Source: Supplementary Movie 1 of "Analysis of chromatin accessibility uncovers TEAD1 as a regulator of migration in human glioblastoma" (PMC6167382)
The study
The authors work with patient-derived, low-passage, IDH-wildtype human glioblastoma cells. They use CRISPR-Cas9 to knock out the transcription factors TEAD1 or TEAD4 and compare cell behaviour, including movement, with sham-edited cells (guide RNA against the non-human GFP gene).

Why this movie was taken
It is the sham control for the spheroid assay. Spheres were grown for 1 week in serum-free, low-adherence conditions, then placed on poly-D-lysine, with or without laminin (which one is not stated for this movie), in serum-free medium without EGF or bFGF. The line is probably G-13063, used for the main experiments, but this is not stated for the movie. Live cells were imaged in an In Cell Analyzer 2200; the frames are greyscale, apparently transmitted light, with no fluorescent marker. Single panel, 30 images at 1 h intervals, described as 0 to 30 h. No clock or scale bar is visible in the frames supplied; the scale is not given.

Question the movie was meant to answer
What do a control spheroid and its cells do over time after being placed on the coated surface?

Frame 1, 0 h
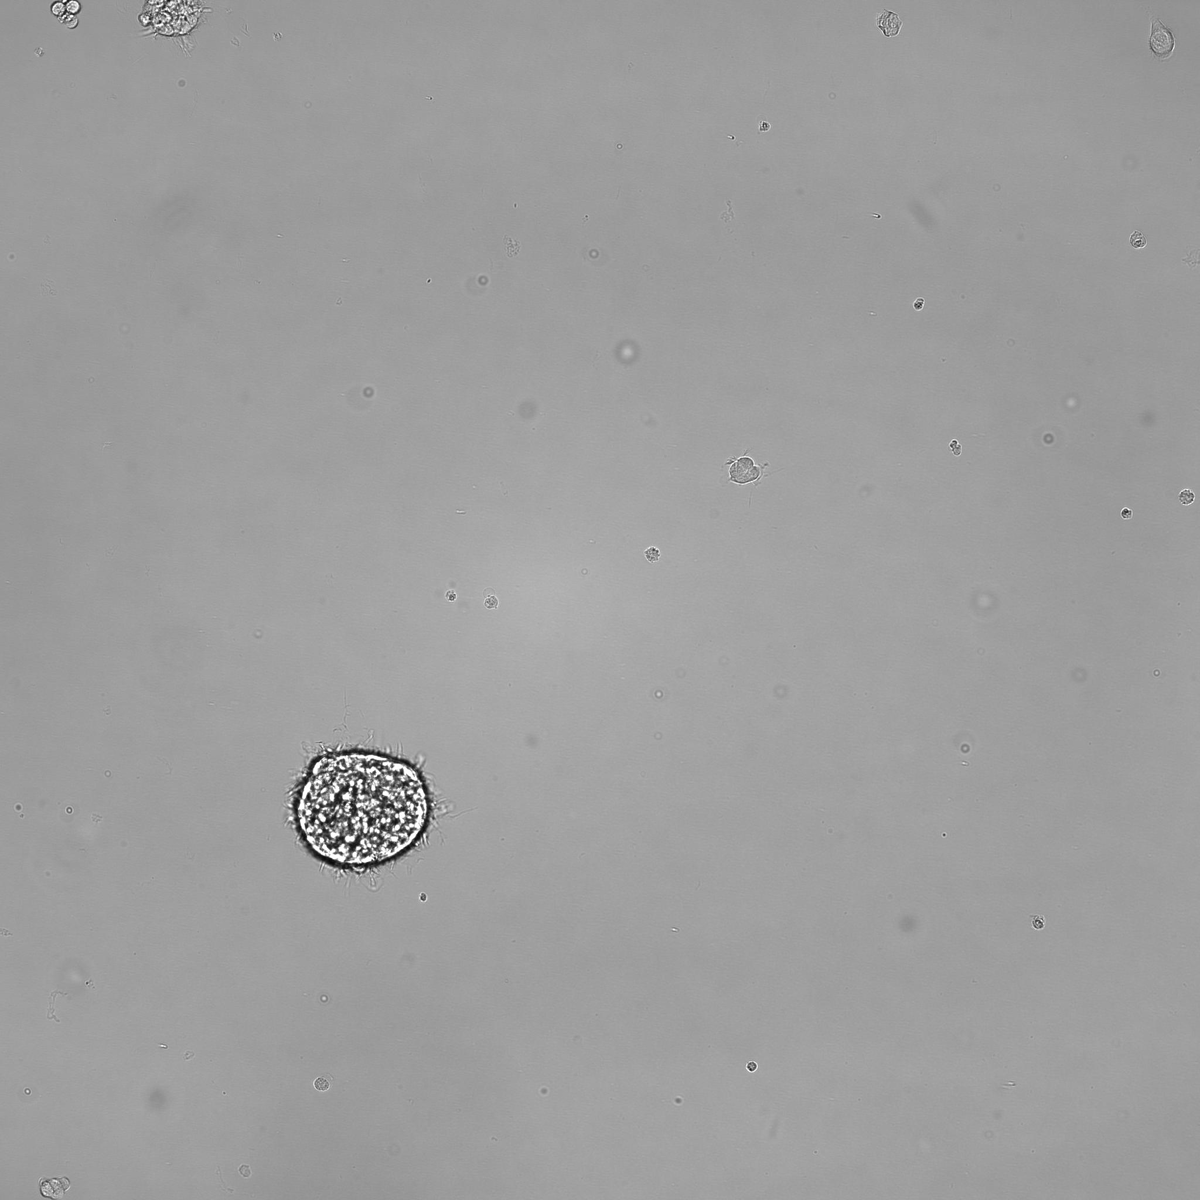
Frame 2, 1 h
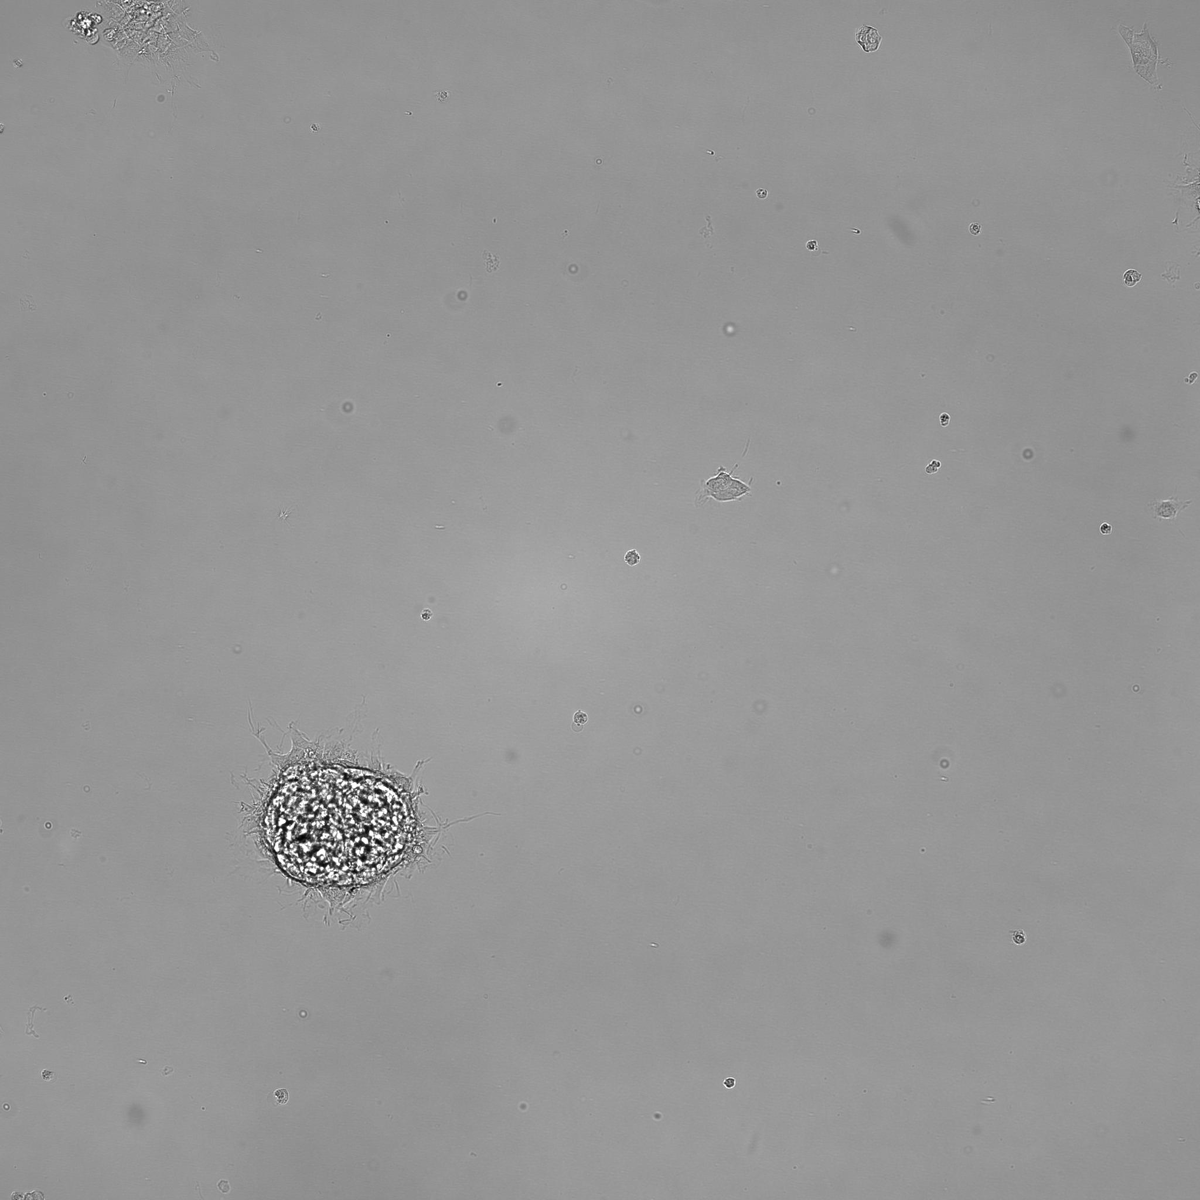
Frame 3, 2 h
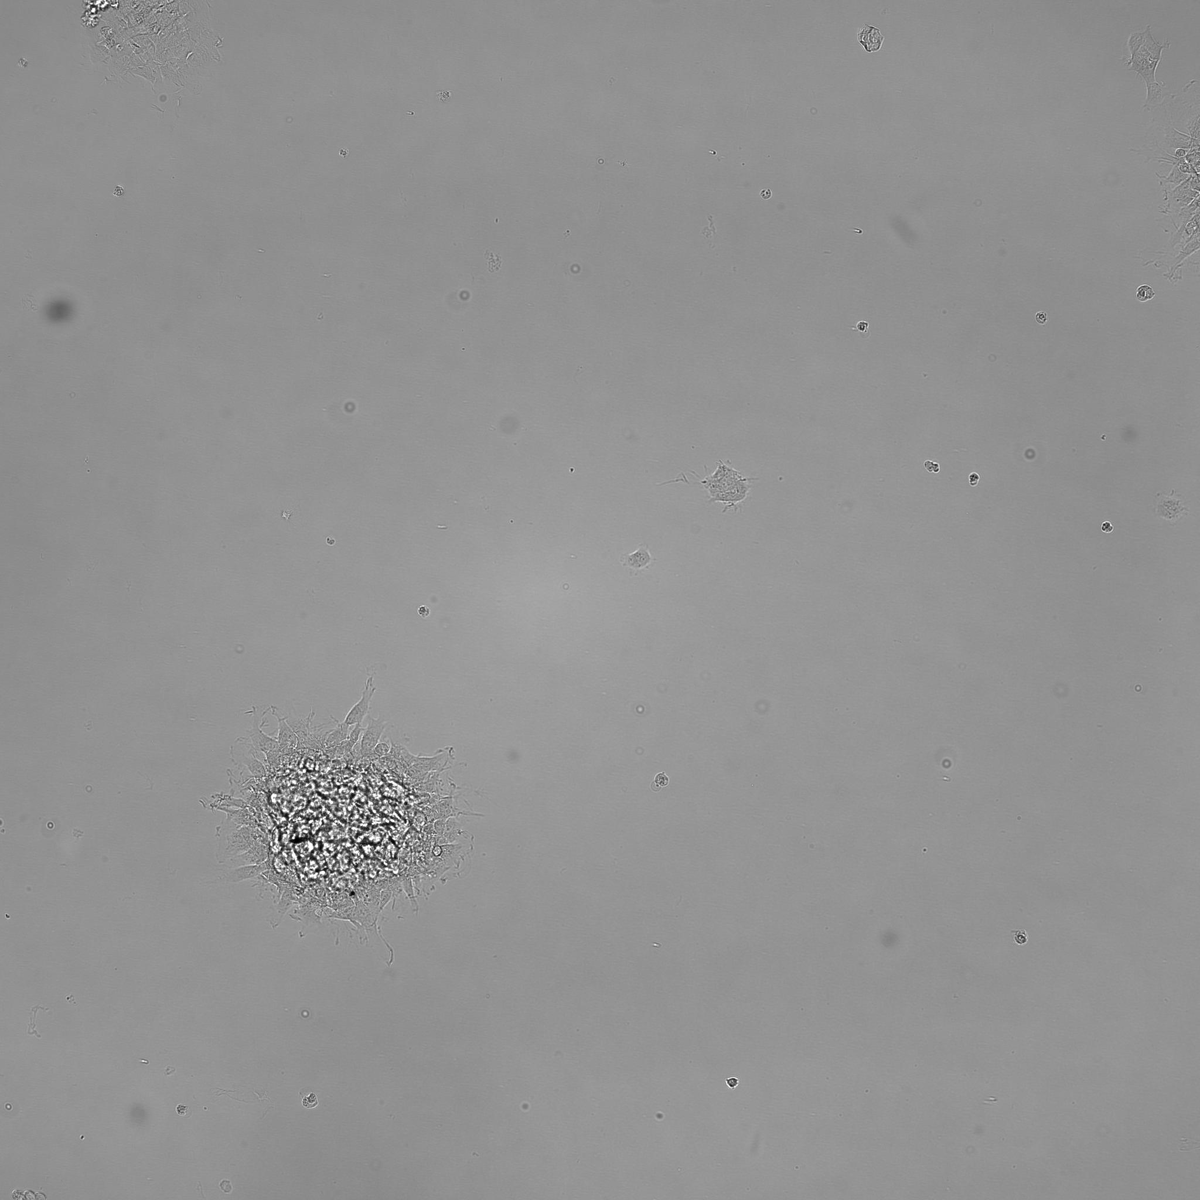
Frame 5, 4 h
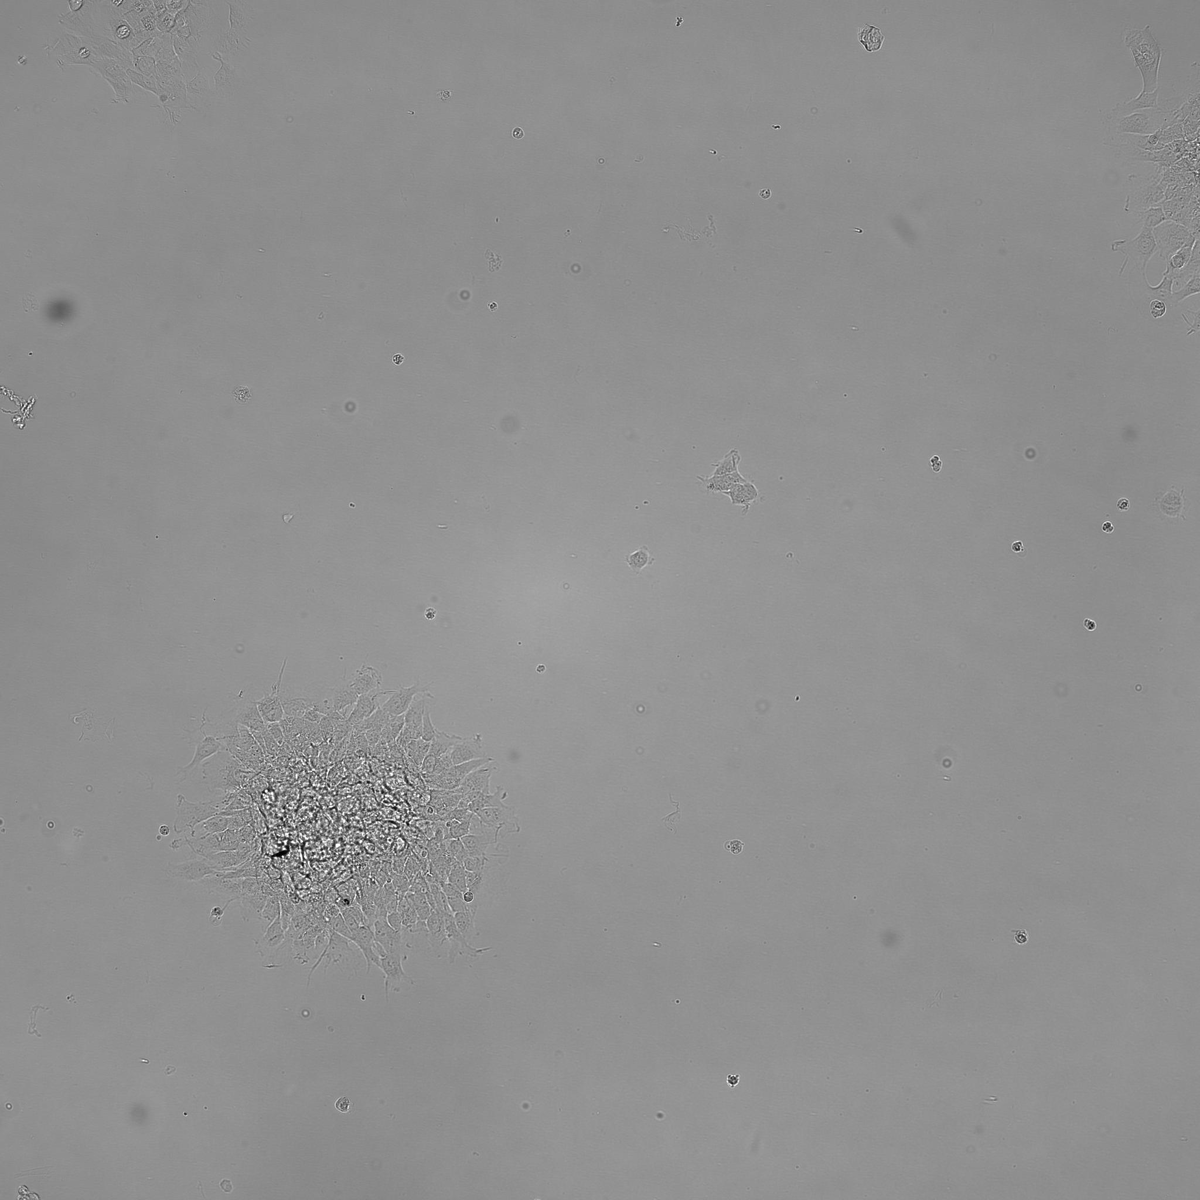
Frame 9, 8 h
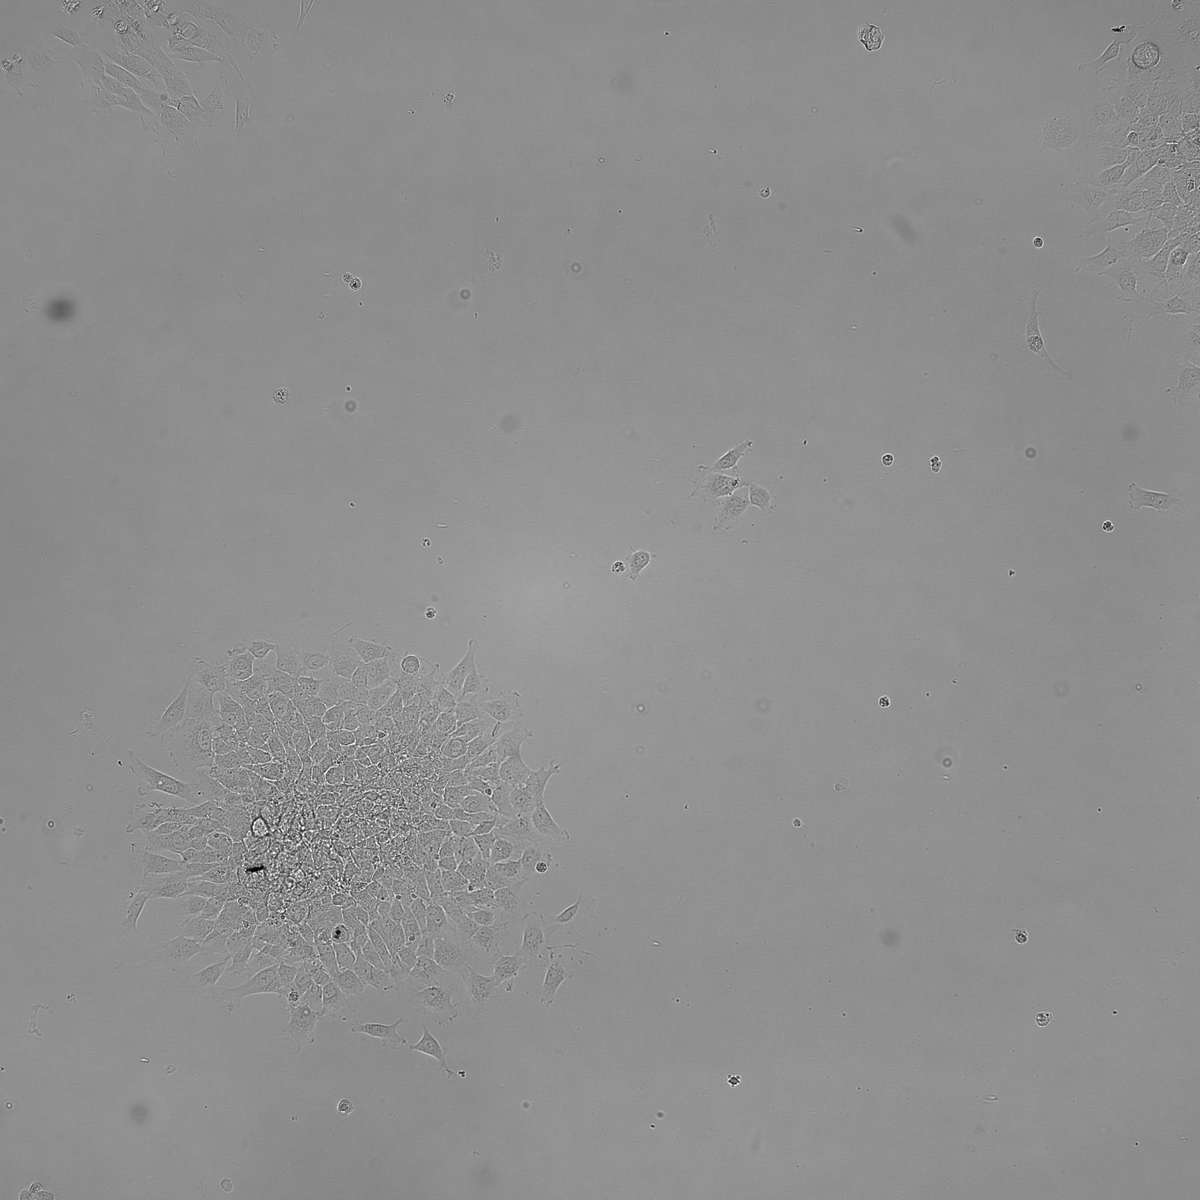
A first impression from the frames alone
Spread area seems to grow almost linearly through both unpacking and dispersal. Seen in frames: the rough widths in the earlier notes (more than 2 times the original at 4 h, about a third wider at 8 h, a further quarter at 12 h, a further fifth at 17 h) give squared widths that rise by a similar amount each hour, about one original projected area per hour. I see no kink when the supply of piled cells runs out at 8-12 h, although the notes describe two different phases. Established knowledge: some spreading cell aggregates and their precursor films follow a diffusive law (radius squared proportional to time), as in tissue wetting, whereas persistent outward crawling at fixed speed would make area accelerate. Inference: one limiting process, such as random motility biased by density or traction against friction, may govern both phases. The slope would then be a simple, fair readout for comparing TEAD knockouts. The widths are estimated by eye.

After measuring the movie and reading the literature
Brain tumour cell spheroid spreads at steady area rate
In the one complete control spheroid filmed, a ball of brain tumour cells on a coated dish covered new ground at an almost constant area per hour with no detectable change of pace as the pile flattened, a behaviour already known for other spreading cell clusters; why it happens here is not settled.

A control glioblastoma spheroid on a coated surface flattens from a ball into a sheet, then loosens into spindly cells. The first reader, by eye, proposed that covered area grows almost linearly through both stages. In the one complete sham spheroid (1 of 1) measurement bears this out: 15.8 thousand pixels per hour over 1-16 h, exponent 0.97 +/- 0.03; constant-speed radius is clearly rejected and a two-slope model gains nothing. A slope change at 9 h is -4 +/- 4 %, and injected 20 % changes are always found. The strictest masks bend down somewhat. In unclipped sectors the line continues to 29 h. Single sectors are irregular, so the law belongs to the whole colony.

It is not universal. The one TEAD1-knockout spheroid stops by about 10 h. Five of six AQP4 and CDH11 rescue clusters grow roughly linearly, two of them followed only to 11 h; large ones keep a thick core. The TEAD1-rescue movie could not be segmented.

Why no kink? The premise that the pile runs out at 8-12 h is weak: core texture fades smoothly and cells keep entering the countable sheet to 28 h. Linear area alone cannot name the limiting process; nuclear tracking in several spheroids is missing. A published wetting theory derives it from a rim drawing cells out of a lasting aggregate, with film speed falling outwards. Here outward image velocity mostly rises with radius inside 280 px, and controls show the method can recover the opposite profile. Area per detected cell rises about 1.5-fold. Loosening of a crowded colony is therefore my leading reading, at about even odds. Against it: inner cell density levels off, late interior strain is too low for uniform dilation, and at the strictest quality cut the velocity rise is weak or absent. 'Motility biased by density' is plausible; 'traction against friction' in its permeation form fits the sham worse but is not excluded.

As a readout, area slope separates sham, rescue and knockout in single examples, but 'fair' is untested: slope per starting area varies up to about two-fold within a movie, and the knockout needs an arrest time.

The paper scores only endpoint area at 1 h and 30/36 h; I found no growth curve in the text or supplements searched, whose figure pages I did not view. Linear area is already published for other aggregates (PMC5691206), while two glioblastoma papers fit diameter linearly over 8 h. This is a measured new case of known behaviour.

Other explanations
1. Reservoir feeding / permeation-limited wetting (rim pull against viscous entry of cells from a lasting aggregate), the published derivation of A~t (PMC5691206). FOR: same law; cell number in the countable sheet keeps rising; large rescue spheroids keep a core while area grows linearly. AGAINST in the sham: its film should move as R*Rdot/r, slower further out, the opposite of the measured profile within 280 px at loose and middle cuts from 12 h on. About 25 %; open for the rescues.
2. Coincidence of separate processes (attachment/spreading, unpacking, rim dispersal) adding up to a near-straight line. FOR: sectors disagree, late strain deficit, strict masks bend. AGAINST: slope change of only -4 +/- 4 % in the main mask. About 25 %.
3. Constant-speed crawling: rejected, AICc worse by about 40 over 1-16 h and by 43-47 AIC units in unclipped sectors to 29 h.
4. Segmentation or clipping artefact: rejected by threshold variation and unclipped sectors. Proliferation: unlikely (Fig. 3b), mitoses not counted.

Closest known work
Nearest: PMC5691206 (opened): ECad-GFP cell aggregates on fibronectin glass; spread area linear in time in all conditions, (A-A0)/R0 = V*t, called diffusive. Same: linear area and its slope as readout. Left as new: the law in one patient-derived glioblastoma sham spheroid and five rescue clusters, its absence in one knockout, and a velocity profile that does not look like v~1/r.
PMC5303286 and PMC4540426 (opened): glioblastoma aggregate dispersal velocity from a straight-line fit of DIAMETER against time over 8 h. Same assay family; a linear diameter does not fit this sheet.
PMC5990758 (abstract in search only): monolayer migration without proliferation; velocity rises linearly with cell effective radius. Related, not opened.
PMC6896086, PMC3184095 (search listing only): glioblastoma spheroid dispersal.
PMC3088609, recalled as the original aggregate-wetting paper, was not in the open collection; not checked.

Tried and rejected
Constant-radius-speed and broken-line models. A universal linear law: fails in 1 of 1 knockout and 1 of 6 rescue clusters. Slope divided by starting area as a size-free score: CDH11 clusters 0.20, 0.36, 0.35 (slope/R0 52, 46, 35); AQP4 0.52, 0.94, 0.49 (slope/R0 96, 104, 51); three clusters each, neither collapses cleanly. Whole-range velocity exponents: not used as a test, since rim vectors near zero dominate them; they range from 0.64 to -2.48. Movie 3 masks: discarded (ring edge; small clusters merged).

